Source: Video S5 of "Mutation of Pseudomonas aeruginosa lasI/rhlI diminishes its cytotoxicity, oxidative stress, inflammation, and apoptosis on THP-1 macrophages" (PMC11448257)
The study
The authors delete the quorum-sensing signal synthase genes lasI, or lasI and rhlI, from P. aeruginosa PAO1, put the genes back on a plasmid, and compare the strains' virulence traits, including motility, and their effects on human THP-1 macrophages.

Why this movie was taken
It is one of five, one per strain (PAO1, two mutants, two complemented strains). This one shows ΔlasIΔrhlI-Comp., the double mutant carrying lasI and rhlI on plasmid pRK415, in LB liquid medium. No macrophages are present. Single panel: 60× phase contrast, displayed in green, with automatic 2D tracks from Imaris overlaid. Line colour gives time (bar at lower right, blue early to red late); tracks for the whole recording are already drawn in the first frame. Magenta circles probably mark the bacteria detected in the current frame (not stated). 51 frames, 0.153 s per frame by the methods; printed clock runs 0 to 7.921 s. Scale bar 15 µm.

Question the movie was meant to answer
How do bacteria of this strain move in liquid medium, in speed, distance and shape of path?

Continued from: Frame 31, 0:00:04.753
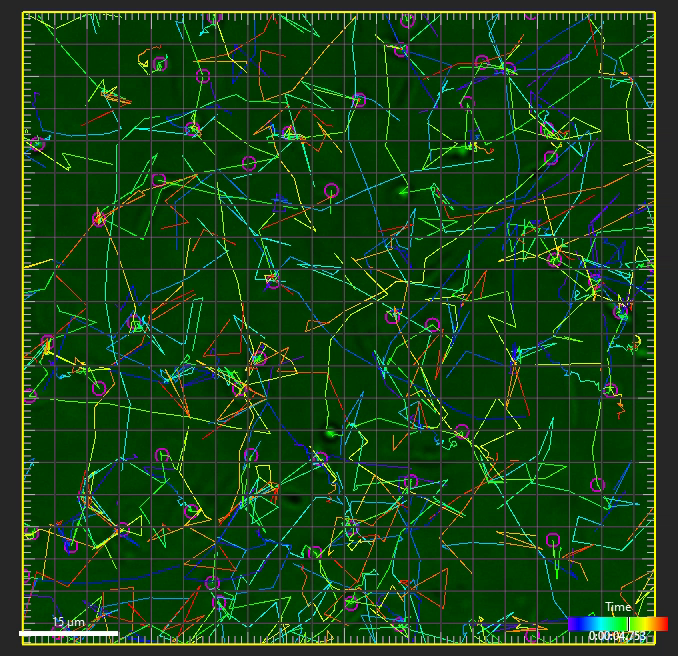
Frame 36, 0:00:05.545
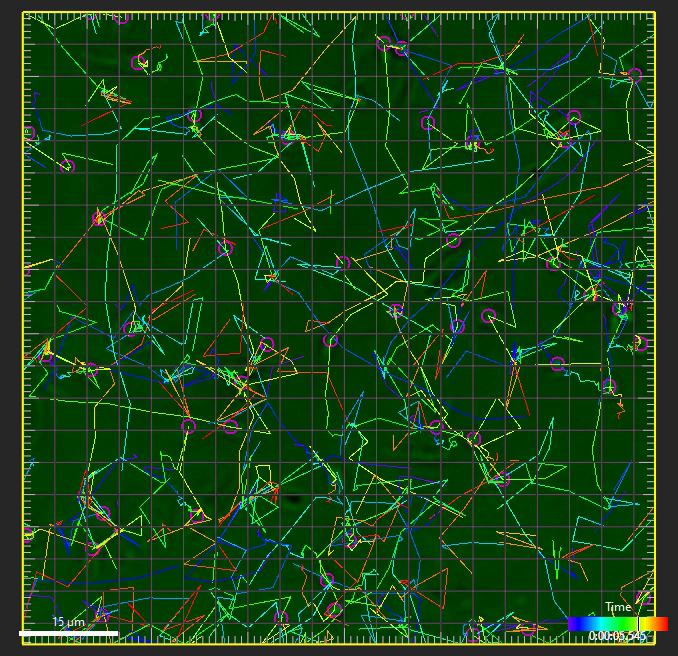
Two cells that looked stationary have levelled out and swum off. The one just below the centre, seen end-on as a round spot, lengthens into a rod in the focal plane as it begins to travel, then follows one nearly straight path for about 14 µm at roughly 16, 17, 20 and 32 µm/s. Because its visible length grows with its speed, the gradual rise is explained at least partly by a tilted cell turning level; rising motor thrust or release from the glass is possible but not needed.

The second, above and right of centre, also changes from a round spot to a rod before running about 22 µm toward the top at 32-44 µm/s. Very low 2D speed can therefore hide a swimmer moving in depth.

In the upper right a swimmer holds a gently curving run for the whole 0.8 s, about 20 µm at a steady 23-27 µm/s apart from one missed detection. Motor direction can therefore stay unchanged that long. At the right, a run at about 34 µm/s ends in a sharp turn near a slow cell, perhaps a false link. Some slow cells remain fixed, supporting attachment.

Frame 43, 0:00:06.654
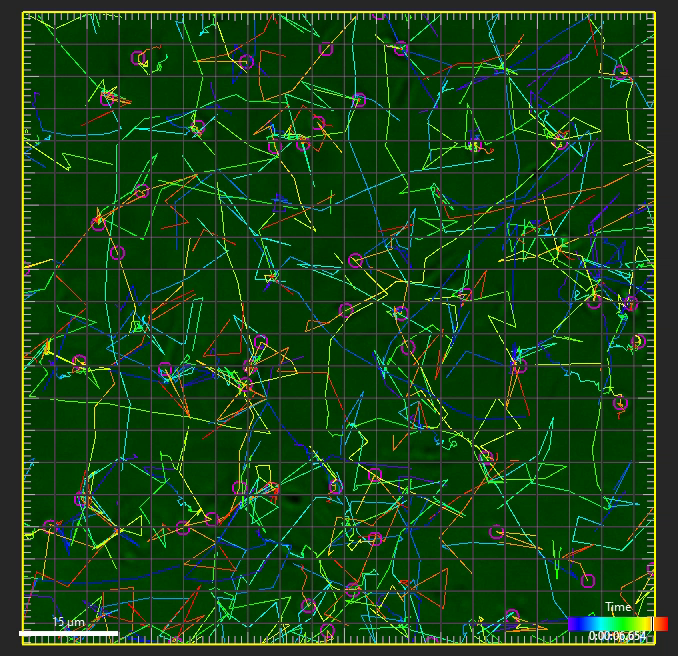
Flagellar motors keep several runs going for a second or more. A swimmer left of centre travels about 37 µm in 1.11 s along a gently bending path at roughly 29-37 µm/s, having already held this course for about 0.3 s. It is faint and passes a cluster of slow bacteria midway, so its identity there is not fully secure.

The cell that levelled out just below the centre continues at about 31, then 40 µm/s, and meets the gently curving swimmer from the upper right coming the opposite way. Both bodies stay visible, and each goes on along its own line: the first at a steady 34-40 µm/s, the second at about 17. Its speed therefore settles once it is level. The slower swimmer has now run about 44 µm in 2.1 s without reversing.

Right of centre, a cell follows a nearly straight course for about 11 µm, averaging 17 µm/s, then moves only about 0.6 µm in the last step. Its motor may have paused, or it may have touched the glass.

Several slow cells remain within about 1 µm over the whole interval, strengthening the case for attachment.

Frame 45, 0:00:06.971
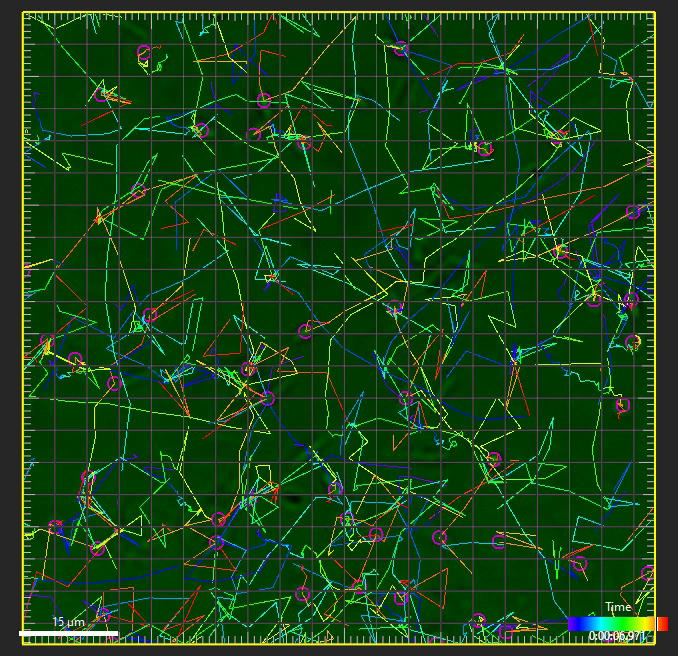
Flagellar runs continue, and two more swimmers cross near the top, left of centre. One covers about 17 µm on a straight line at 51, then 57 µm/s. The other moves up through the same area at about 21, then 25 µm/s, with its body along its path. The track leaves the fast cell halfway and continues on the slow one, which looks like a 30° bend with slowing, but neither cell visibly turns.

Just left of centre, another cell holds a nearly straight heading at about 19, then 25 µm/s, and reaches a fold in its track, making it a second reversal candidate.

In the lower right, a track jumps about 7 µm and returns to within 1.5 µm of its start. This is more likely a missed slow cell linked to a passing swimmer than two reversals.

At least six cells stay within about 0.8 µm, supporting attachment. A few others creep 1-2 µm, several one way but one in another direction, so drift remains uneven.

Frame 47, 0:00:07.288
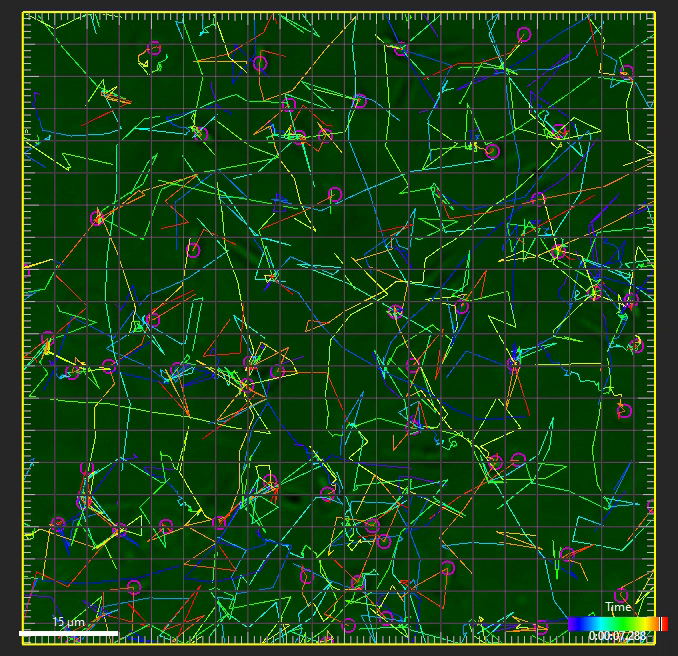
Flagellar thrust carries one swimmer across the upper right on the fastest sustained steps of this interval, about 53 then 65 µm/s. Its nearly straight path continues smoothly in the pre-drawn track, so one swimmer is more likely than a chance link.

The slower of the two cells that crossed near the top keeps its heading at about 17-19 µm/s, its body still along its path. The drawn line turns by roughly 100° there only because it joins this cell to the faster one, so no motor needs to have switched.

The second reversal candidate, left of centre, now looks doubtful. The tracker folds its path, but another detection lies ahead of it and then curves on at about 22-25 µm/s, matching its earlier speed. The cell may simply have kept swimming while the tracker linked a different one. Automatic tracks can thus exaggerate turning.

At least seven cells again stay within about 1 µm, consistent with attachment.

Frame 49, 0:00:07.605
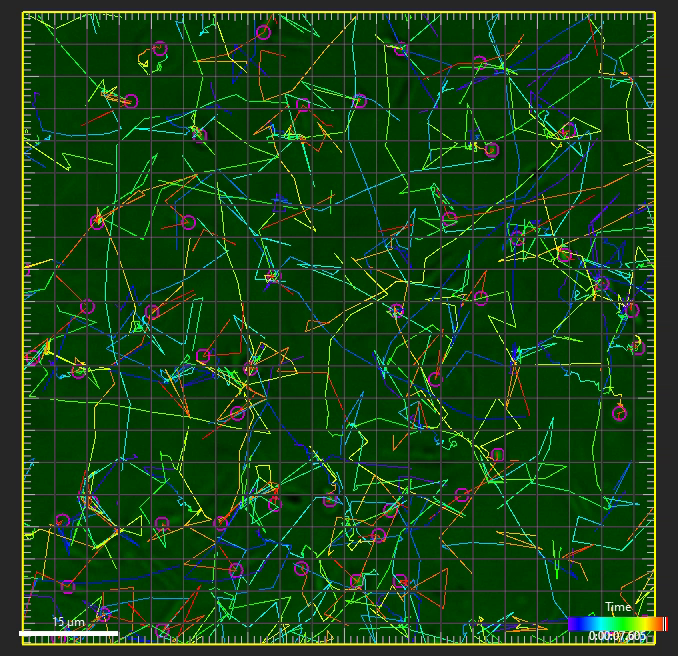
Flagellar thrust keeps the fastest swimmer going, but no longer at a steady rate. The cell crossing the upper right makes about 48, then 39 µm/s, down from 65, while staying nearly straight. It has now covered roughly 32 µm in 0.63 s without reversing. Its motor may be slowing, or the cell may be tilting out of the focal plane; a sharp turn in the pre-drawn track lies close to its present position.

In the lower right, another cell leaves a slow neighbour and runs almost straight at about 36, then 28 µm/s. Near the top right, one bends by about 35° while speeding up from about 22 to 31 µm/s, so a change of heading need not involve a reversal.

Right of centre, a cell covers nearly 14 µm on a straight line at about 43 µm/s in both steps, with its body in line. The track doubles back about 4 µm onto a blurred cell lying deeper or higher in the liquid, but the swimmer itself lies ahead, so this is not a reversal.

At least six cells again stay within about 0.8 µm, consistent with attachment.

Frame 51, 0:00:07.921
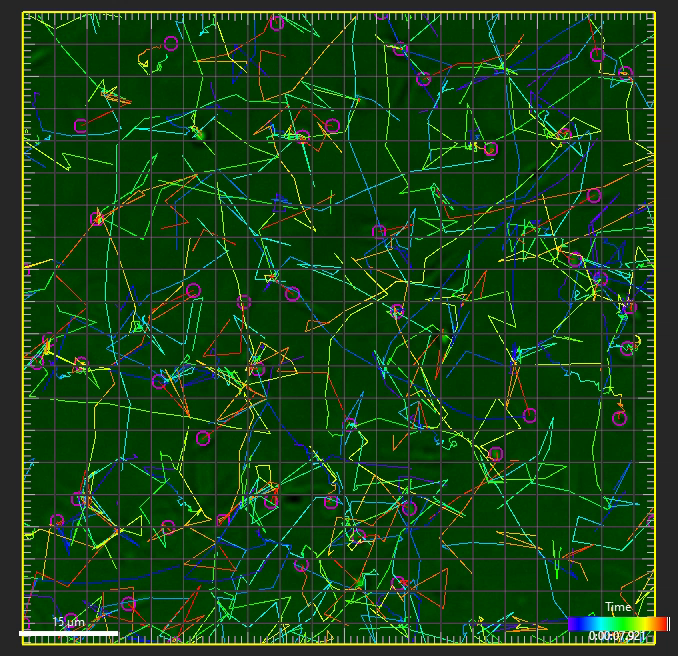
Flagellar thrust keeps the fast cell crossing the upper right on its course. The tracker turns its path sharply, but another detection lies straight ahead and advances at about 34 and 35 µm/s, so that turn is probably a false link. If so, this cell has run about 43 µm in 0.95 s, slowing from 65 µm/s.

To its right the swimmer from right of centre runs the opposite way at about 40, then 45 µm/s, completing about 27 µm in 0.63 s on one straight line. Left of centre a cell speeds up from roughly 15 to 27 µm/s on one heading. At least seven cells stay within about 0.8 µm, probably attached. Near the upper left, one of the slow cells, seen as a short rod so far, now appears as a bright round spot at the same place, so it has probably swung end-on while held at one pole.

As recording ends, the complemented strain clearly contains working swimmers with mostly straight or gently curved runs. Most sharp corners in the tracks come from cells passing each other, so reversals are rarer than the lines suggest. Whether the restored synthases affect this requires the other strains.

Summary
*P. aeruginosa* swims by rotating one polar flagellum. Drag stops a cell almost at once when thrust stops, so a heading held over several steps implies a working motor. From 0 s the suspension mixed swimmers with cells that barely moved. Until about 3.5 s many loose cells also shared a weak, uneven drift; later they shared no clear direction. Apparent speeds mostly ranged from 15 to 50 µm/s. Where bodies as well as tracks could be followed, runs were long: about 68 µm in 2.5 s (0.63-3.17 s), a wide arc of about 60 µm in 1.4 s (1.27-2.69 s), about 55 µm at 50 µm/s (2.53-3.64 s), 44 µm in 2.1 s (4.59-6.65 s) and probably 43 µm in 0.95 s (6.97-7.92 s). Several sharp turns in the tracks proved to be two cells passing. Only one probable reversal remained, at 3.64-4.12 s. Two cells that seemed stationary near 4.4-4.75 s were seen end-on, then levelled and swam. Several bacteria stayed within about 1 µm throughout, probably attached to the glass.

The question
Partly. Many bacteria of the complemented strain swim actively, mostly at about 20-50 µm/s, with some steps near 65 µm/s. Their paths are mostly straight or gently curved; clear runs cover about 10-70 µm before the cell is lost or turns. Reversal frequency and total distance per cell remain unresolved: at about 0.155 s per frame tracks switch between cells, cells leave focus, and drift moves non-swimmers. Apparent reversals in the automatic tracks should not be counted as such. Measured the same way, about 30% of frame-to-frame steps here exceed 15 µm/s, against 27% in the uncomplemented double mutant, 34% in Δ*lasI*, 40% in its complemented strain and 43% in PAO1, while typical speeds during runs are similar (about 24-29 µm/s). With one recording per strain and imperfect links, this shows no clear loss or restoration of swimming speed; whether *lasI* and *rhlI* change the swimming fraction needs replicates.

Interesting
1. Two cells changed from a contracting ring to a round spot and then to a moving rod (4.4-5.2 s). They were probably swimming along the viewing axis before levelling, so slow 2D speed need not mean a stopped motor. Confidence is moderate to high for levelling; one of them rose from about 16 to 40 µm/s, and a rise in motor torque could still contribute. Fast 3D tracking, with *motAB* and *motCD* mutants, would separate these.

2. Reversals seem rare here: some runs lasted over 2 s, although tethered PAO1 motors hold each direction for about 1.2-1.4 s on average, with wide spread (PMC4817248). Long runs may simply be the tail of that spread, favoured because I could follow them. Confidence is low; tracking at 100 frames per second or more with stained flagella would test it.

3. Non-swimmers seem to form two groups. One cell at the left stays fixed at both 0 and 7.92 s, while one at the right moves about 12 µm between 1.27 and 7.92 s, more than Brownian motion should allow. Attachment and drift probably explain them, with moderate confidence, though weak propulsion is possible. Tracer beads, a sealed chamber and a flagellum-less mutant would tell, and counting attached cells per strain could reveal a quorum-sensing effect on adhesion.

